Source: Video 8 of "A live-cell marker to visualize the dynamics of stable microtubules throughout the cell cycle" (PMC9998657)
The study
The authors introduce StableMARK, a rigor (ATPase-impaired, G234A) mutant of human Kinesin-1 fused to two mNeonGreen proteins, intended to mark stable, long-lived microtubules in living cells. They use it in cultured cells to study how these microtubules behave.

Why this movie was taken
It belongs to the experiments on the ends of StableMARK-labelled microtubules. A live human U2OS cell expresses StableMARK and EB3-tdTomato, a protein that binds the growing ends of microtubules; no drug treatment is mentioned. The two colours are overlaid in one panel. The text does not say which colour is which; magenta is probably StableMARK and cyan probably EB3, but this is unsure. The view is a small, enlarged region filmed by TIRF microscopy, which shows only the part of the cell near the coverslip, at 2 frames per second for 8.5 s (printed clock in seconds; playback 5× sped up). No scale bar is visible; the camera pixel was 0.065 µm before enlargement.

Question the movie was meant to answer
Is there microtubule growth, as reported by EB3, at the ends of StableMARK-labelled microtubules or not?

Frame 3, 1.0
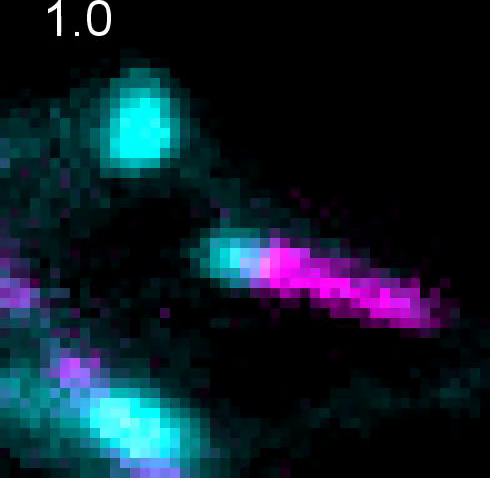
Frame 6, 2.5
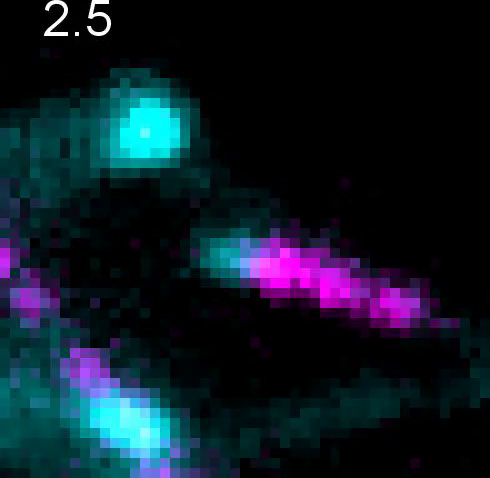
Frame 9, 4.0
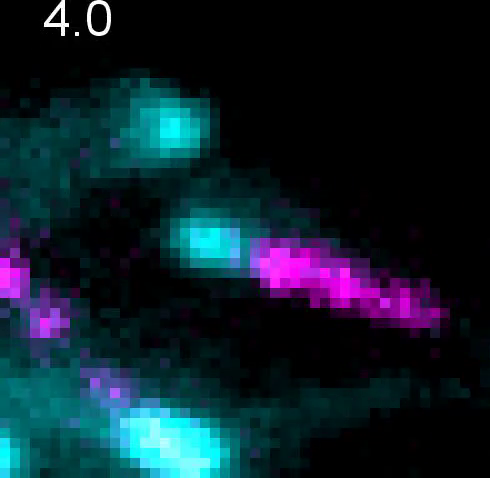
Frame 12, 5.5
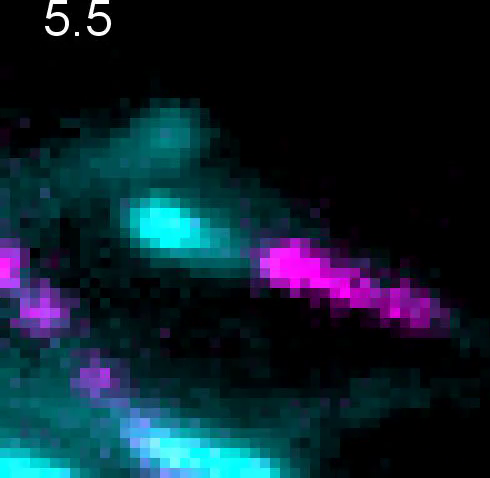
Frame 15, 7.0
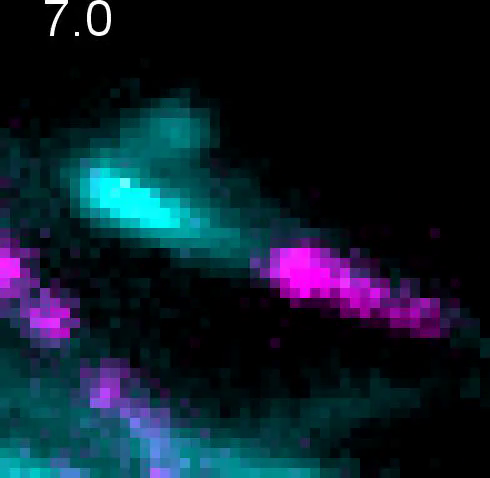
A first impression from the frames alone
Sharp, persistent boundary: new EB3-bearing lattice gains no clear StableMARK while the old lattice stays labelled. Seen: EB3 appears against one tip of the segment by 0.5-1.0 s, separates from it by 4.0-4.5 s, and its front ends roughly 1.8 µm beyond the segment. A dim EB3 tail leads back to the StableMARK edge, and no clear StableMARK appears in between, even on the oldest new lattice next to the edge, which is several seconds old. Known: EB proteins bind GTP-like lattice and are released as it matures; rigor kinesin binding is associated with an expanded lattice. Inference: one microtubule carries two lattice states that the two probes read in a complementary way, with the border kept at the site where growth restarted. Slow binding or little free motor would look the same. The colour assignment is inferred from behaviour, and a dynamic neighbour emerging from behind the segment is not excluded.

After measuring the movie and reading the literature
Newly grown microtubule stays unlabelled beside old lattice
In one filmed event, growth appears to start at the end of a microtubule carrying a marker of stable microtubules, and the new stretch picks up almost no marker within about 4-7 seconds; the paper already plots this event, and its data on brief marker binding lead one to expect it.

What cannot be tested comes first. This is 1 event in 1 cell, with no tubulin channel, so whether the old segment and new growth are one microtubule is inferred, and lattice conformation is not measured at all.

Within that limit the observation holds. Figure labels settle the colours: StableMARK magenta, EB3 cyan. EB3 appears at one tip between 0 and 0.5 s, lingers within about 2 pixels until about 3 s, then leaves at 0.21 um/s, an ordinary speed. The StableMARK edge stays 0.06-0.09 um wide in 18 of 18 frames. On the oldest new lattice, about 4-7 s old at the end, StableMARK is 0.8-2.3% of the old segment's display level, slightly above off-path boxes, and it has fallen rather than risen.

Three measurements qualify it. Some StableMARK-channel signal lies under the comet, up to about three times that of an equally bright EB3 blob, which bleed-through alone does not explain; clipping and compression leave its origin open. The border is fixed to the segment rather than the cell, as the pattern slides back about 0.16 um. And the segment shortens slightly and dims by 28%.

The interpretation goes further than the pixels. Young lattice could be bare because the marker lands slowly, leaves quickly, lacks a helper such as MAP7, or meets a compact lattice. The paper supports fast release: 0.65 s dwell over 5,006 events on dynamic microtubules. Its support for expansion as the cause is modest, 1.47-fold in vitro with almost no release from either lattice. The probes are not complementary here, since EB3 fades near the border without StableMARK rising.

The source already shows it. Fig. 6E plots such a sharp border as a kymograph; Fig. S5C has a non-acetylated extension on an acetylated tip; the review history says dynamic microtubules are not decorated. The event is itself uncommon: 92.8% of 97 ends had no comet. The nearest outside paper, which I opened, quantified the motile 1-560 kinesin-1 fragment on new versus older lattice and found it weaker on the new. A later paper found StableMARK microtubules expanded, averaged per microtubule.

What is left as new is a small measurement on one event. Whether a conformational border exists within a microtubule, and how long it lasts, needs tubulin imaging over minutes. I score it low.

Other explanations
Probabilities are judgements; 1, 2 and 5 can coexist with one microtubule.
1. Slow landing or little free marker, no lattice difference: about 35% sufficient alone, not excluded. For: lattice only 4-7 s old. Against: the 0.65 s dwell shows fast release. A rough scaling of Fig. S2D (about 2 motors/um/nM in 90 s) to a free 20 nM would give about 3 motors per um in 6.5 s, but free concentration in this cell is unknown and the buffer differs, so this decides nothing.
2. Missing co-factor on young lattice, such as MAP7, which populates new ends with a delay and recruits KIF5B-560: plausible, not separable; unknown whether the rigor motor needs it.
3. A dynamic neighbour emerging from behind the segment or entering the TIRF field: about 20%. For: no tubulin image, bent path, about 2.5 s near the tip without clear progress. Against: no spot on the segment at 0 s, appearance exactly at the tip.
4. Display clipping hides weak StableMARK: low levels only. The grey panels show no line between comet and segment at 5.0 or 8.5 s.
5. Signal under the comet is bleed-through, chroma compression or free marker: likely for most of it, since it scales with EB3, but the excess over the matched blob goes against bleed-through alone; weak true comet binding is not excluded.

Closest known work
Nearest outside the source: PMC7710357 (Serra-Marques 2020 eLife; opened). TIRF kymographs and quantification of KIF5B-560-GFP on newly grown EB3-positive versus older EB3-negative lattice; KIF5B is less active on new segments and MAP7 fills them with delay. Same: a kinesin-1 motor fragment of the same length (1-560), poor on young lattice, read with EB3. Different: motile rather than rigor motor, HeLa cells, old lattice not chosen as a StableMARK segment. 
Source PMC9998657 (opened): same event, same marker. 
PMC11471893 (opened): StableMARK microtubules are expanded (about 41.9 A), averaged per microtubule; the passages read show no within-microtubule transition. 
PMC5746200 (opened): rigor Kif5a marks acetylated, not tyrosinated, microtubules in fixed cells. 
PMC2749942 (abstract only): kinesin-1 prefers stable modified microtubules. 
Infante 2000, Webster 1987 (cited in the source; not opened). 
Left as new: only a display-level measurement, in 1 event, that marker on new lattice stays near 1-2% of old and does not rise in 4-7 s.

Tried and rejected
Colour swap: rejected by Fig. 6D. Marker filling with age: signal falls. Edge broadening: none in 18 frames. Segment slide as an extra finding: pattern shift of 2.5 px is clear, but the early path is noisy, the segment shortens and dims, and the drift control is poor; not claimed. Weak comet signal as a finding: compromised by clipping, bleed-through and compression. Repeats by V2/V3 overlay: channels look offset and crowded, so no unlabelled extension could be assigned. Scaling Fig. S2 landing rates to the cell: free concentration unknown, inconclusive.

